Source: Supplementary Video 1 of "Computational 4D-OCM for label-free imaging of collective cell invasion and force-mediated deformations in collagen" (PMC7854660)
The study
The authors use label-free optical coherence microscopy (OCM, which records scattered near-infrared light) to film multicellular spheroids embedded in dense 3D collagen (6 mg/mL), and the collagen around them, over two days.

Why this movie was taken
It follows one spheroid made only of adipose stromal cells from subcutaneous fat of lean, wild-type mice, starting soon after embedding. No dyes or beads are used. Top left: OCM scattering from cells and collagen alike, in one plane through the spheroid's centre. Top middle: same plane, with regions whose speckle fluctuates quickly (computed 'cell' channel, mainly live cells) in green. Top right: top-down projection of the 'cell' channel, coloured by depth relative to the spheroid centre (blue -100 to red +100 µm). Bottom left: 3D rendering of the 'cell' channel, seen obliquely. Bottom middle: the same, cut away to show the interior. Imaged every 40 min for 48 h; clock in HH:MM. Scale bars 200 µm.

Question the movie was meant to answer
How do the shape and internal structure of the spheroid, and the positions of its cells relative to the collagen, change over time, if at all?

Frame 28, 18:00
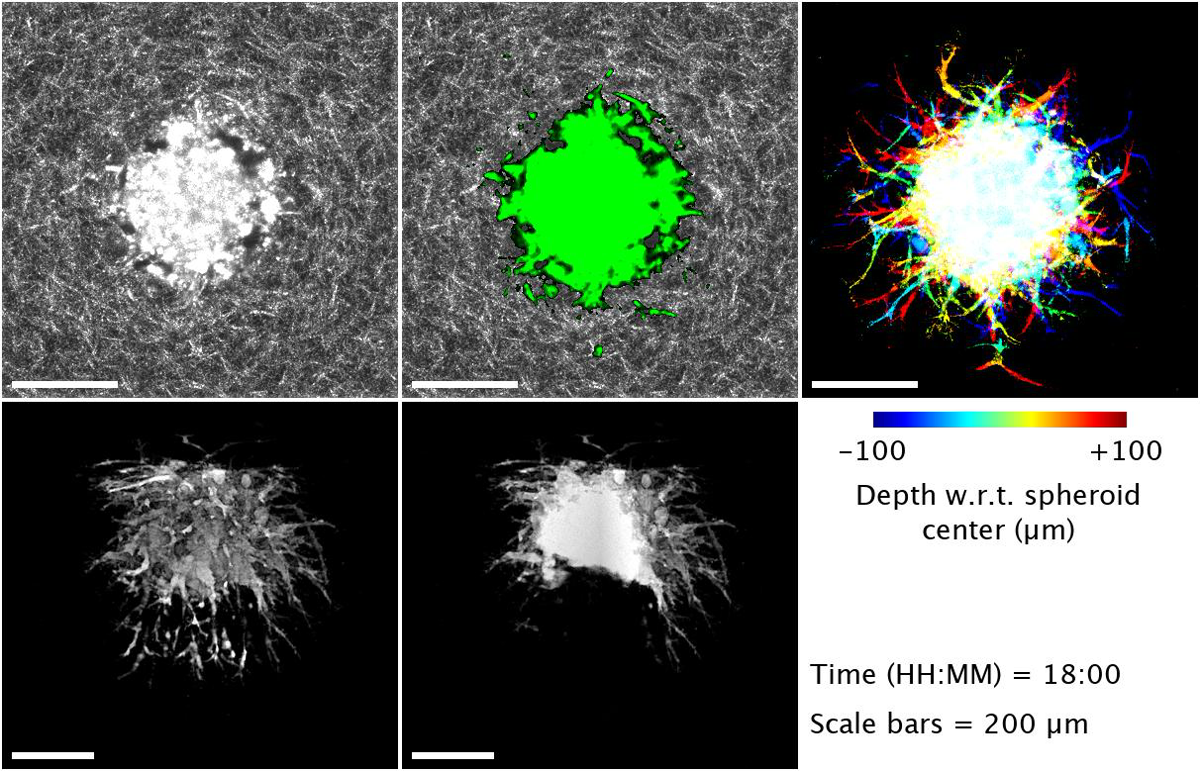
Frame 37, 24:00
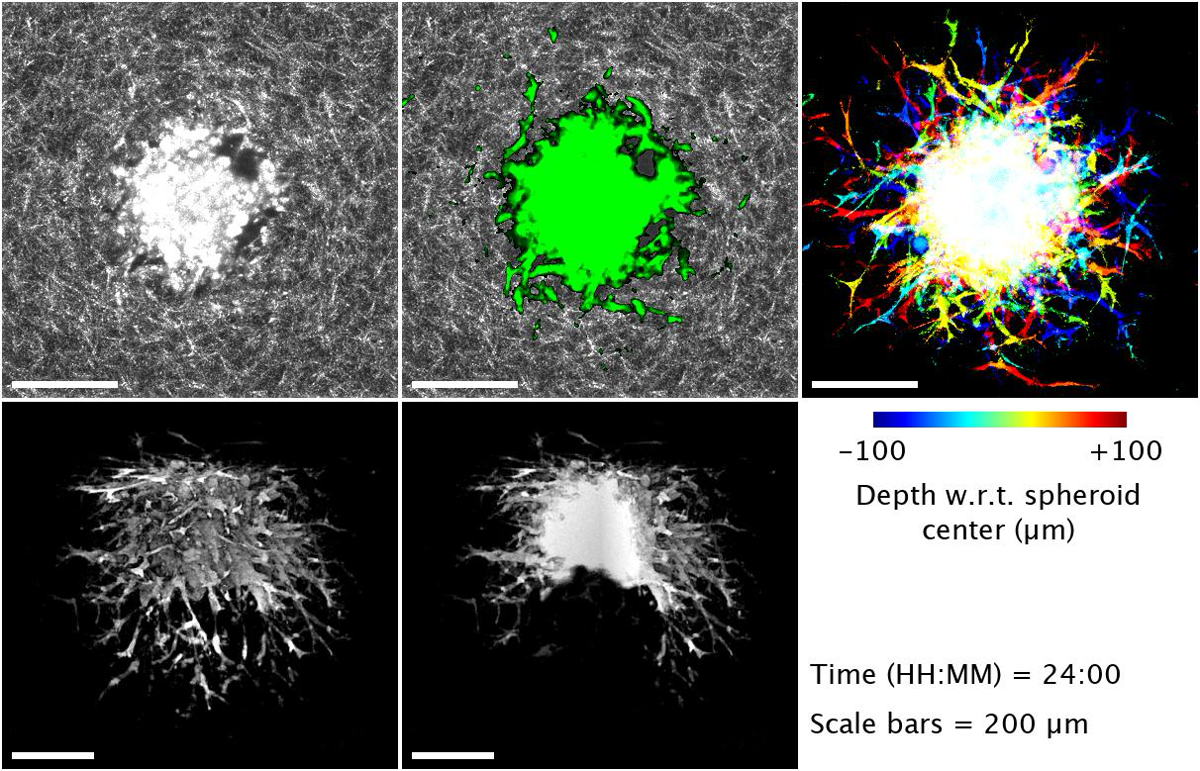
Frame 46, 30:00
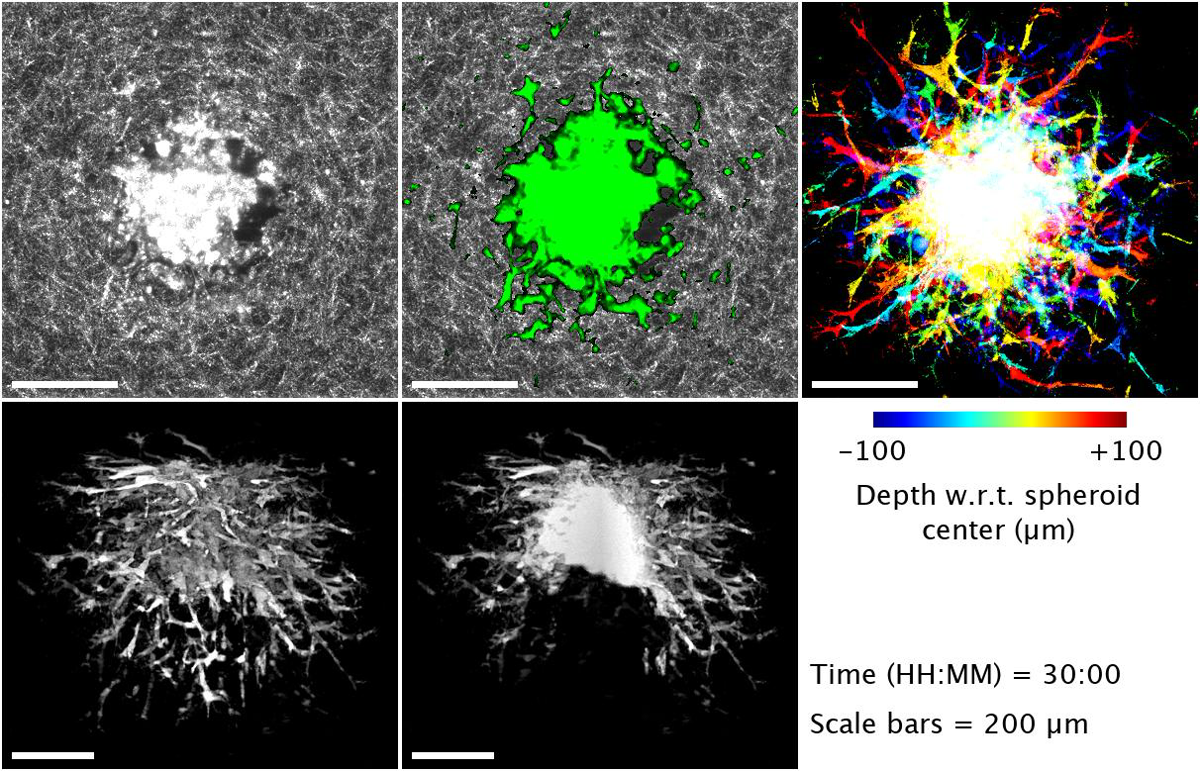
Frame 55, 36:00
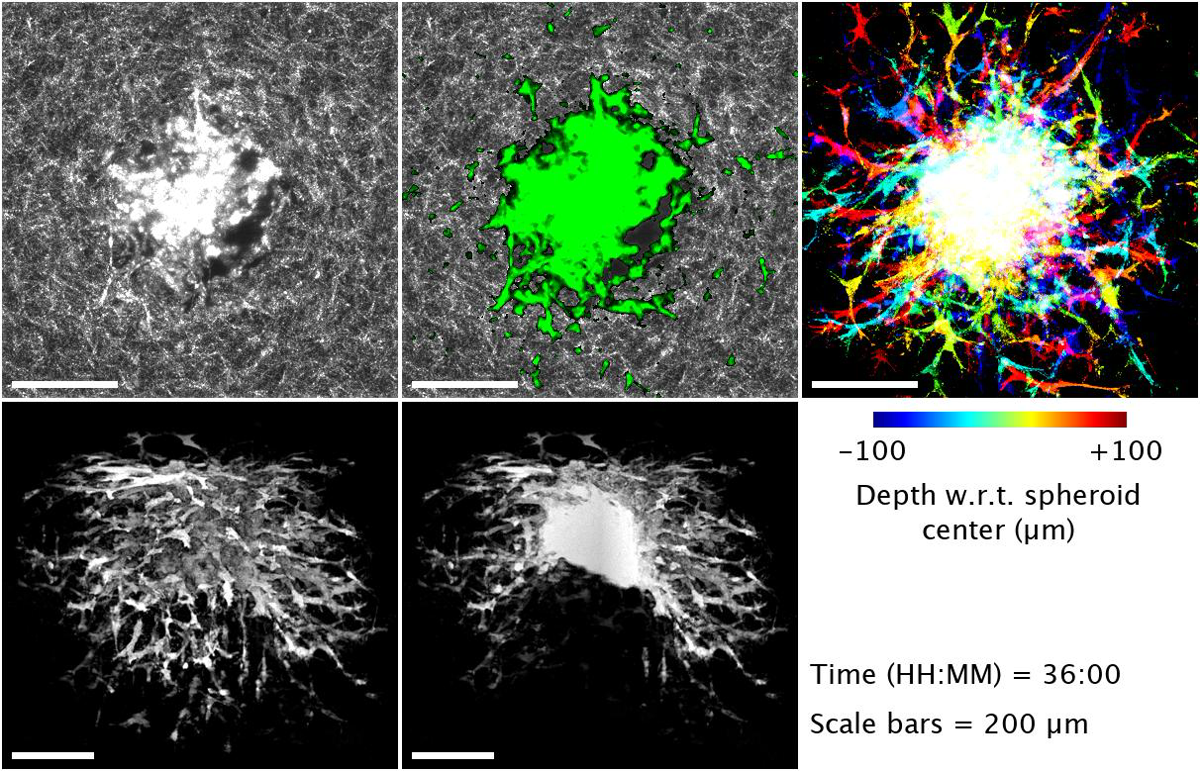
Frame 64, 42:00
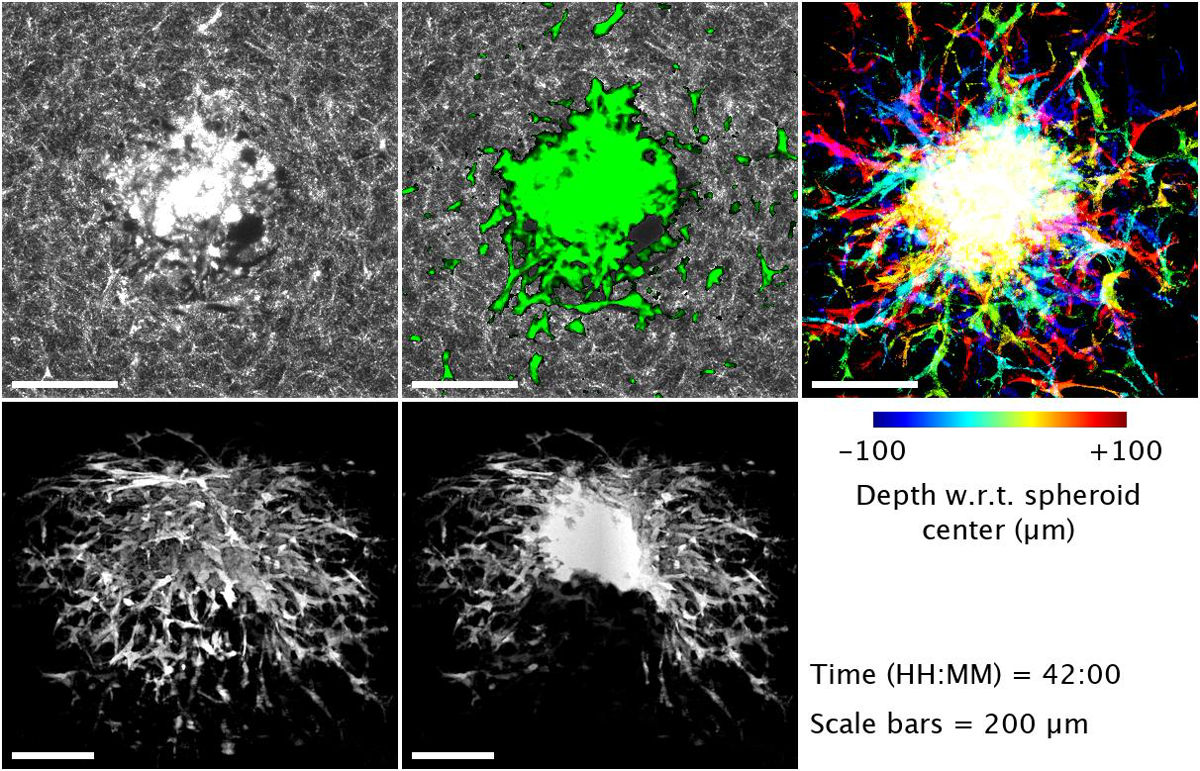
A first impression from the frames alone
Rim pockets may be tall voids spanning much of the depth, not shallow gaps in one plane. Frames: from about frame 35, and clearly at frames 38-46, the shoulder pocket coincides in the projection with a darker patch whose hue mixes only the two depth extremes. The neighbouring core mixes all depths. A similar patch later marks the lower pocket. Inference: mid-depth cell signal is missing along most of a column, with only a roof and a floor of cells, so the cavity is a tall void. The notes treated the pockets from the midplane alone. A lasting, rounded, cell-bordered space in 6 mg/mL collagen could be trapped fluid, a plastically set wall, or a lumen-like space. Projection scaling could exaggerate the effect.

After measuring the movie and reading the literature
Parts of two spheroid rim pockets look tall
As fat-derived stromal cells crawl out of one ball of cells into collagen, two dark pockets open inside the ball's original edge, and a depth-coded view suggests that in part of each pocket live cells are missing through tens of micrometres of depth, perhaps about 100, although no depth slice is available to test this directly.

The deciding test, a slice in depth through the pockets, cannot be run: the volumes are not provided. What follows is an indirect reading of one spheroid.

As stromal cells leave this spheroid, two dark pockets open on its right flank between the core and an outer layer of cells. The depth-coded projection can be partly inverted. Each depth has a colour and each colour channel is a maximum through depth. Green is carried only by mid-depths, so a place poor in green but rich in red and blue must lack bright cells there.

Both pockets carry such patches. They cover at least 400 um2 of the midplane void in 16 of 52 frames for the shoulder (35, 37-51) and 33 of 52 for the lower one. Void and patch coincide better than at any of 23 rotations in 14 of 14 frames, narrowly so at frame 34. Spheroid pixels with cells almost never show the deficit.

How tall is the space? If cells are as bright as 200 of 255, about two thirds to three quarters of each pocket's area at frame 43 is empty for 60 um or more, and about half for 100 um or more. If cells may be as dim as 120, which the cell pixels allow, the first share falls to about one third (shoulder) and one fifth (lower). So a tall part is likely, but 'spanning much of the depth' is not established for whole pockets. Early gaps (frames 25-31) show almost no deficit, and the shoulder's tall phase has gone by about frame 54 while a midplane gap remains. The finding's span of frames 22-72 is therefore too long.

The measured patches lie within the spheroid's original footprint, so vacated space is more likely than digested collagen. Fluid content, cause, true cell caps and a sealed or lumen-like nature are untested. Static material off the midplane would look the same.

A second ASC spheroid forms midplane pockets, depth unknown. A depth slice of a WT ASC spheroid in Fig. S14 looks solid, at an unstated time. Two co-culture movies have much larger through-depth cavities, which the same reading detects; Video 2 also shows that loss of deep signal can mimic a void, though red signal is strong beneath the pockets here.

The paper already names vacated, fluid-filled cavities and shows these pockets in Fig. 1 and similar ones in Fig. 3. What remains is a bounded height and a time course, in one spheroid: a modest refinement.

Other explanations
1. Shallow or sloping gap, only tens of micrometres deep: about 25%. FOR: at the strict threshold (120/255) only 0.19-0.34 of pocket area at frame 43 is >=60 um tall; early gaps have no deficit. AGAINST: simulated gaps of 40 um total or less give no deficit with bright cells, while the darkest patch pixels reach G 37-60.
2. Off-midplane depth filled by collagen or static or dead cells: about 10-15%, not excluded. FOR: the paper says static structures lose speckle contrast. AGAINST: location inside the original footprint; dark raw midplane.
3. Depth attenuation, shadow or display scaling: about 5%. FOR: Video 2 shows a spurious deficit at frame 1 where deep signal is lost. AGAINST: strong red beneath these pockets, white core beside them, rotation control 14 of 14.
4. Lumen-like space or plastically set wall: under 5%; no tracer, polarity or mechanical evidence, and the shoulder's tall phase ends by about frame 52.

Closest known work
PMC7854660 (source; opened) is the nearest: same pockets, same explanation. Left as new: only a bounded estimate of their height and its timing, in one spheroid.
PMC7892880 (opened by word search): stromal spheroids in collagen; no cavity result among hits.
PMC13639091 (opened by word search): collective spheroid invasion in collagen; no cavity result among hits.
PMC11069407 (not opened; abstract): spheroid surface tension and collagen; related mechanics only.
PMC10753497 (not opened): artificial clefts between collagen lattices.
The source's reference 31, the companion invasion study, was not found by search and not read.

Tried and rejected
Panel misregistration: best shift 0,0. Chance overlap: beaten in 14 of 14 frames, though rotations are correlated and early margins are small. Video 3 as the same spheroid rotated: rejected. 3D cutaway as a depth view: unusable. A threshold of 255 for height is uninformative (it passes nearly every pixel). Late shoulder patches after frame 58 overlap the void poorly (0.01-0.33) and are not counted. My first version's 'at least about 60 um' was too strong: it fails for much of the pocket area at strict thresholds.

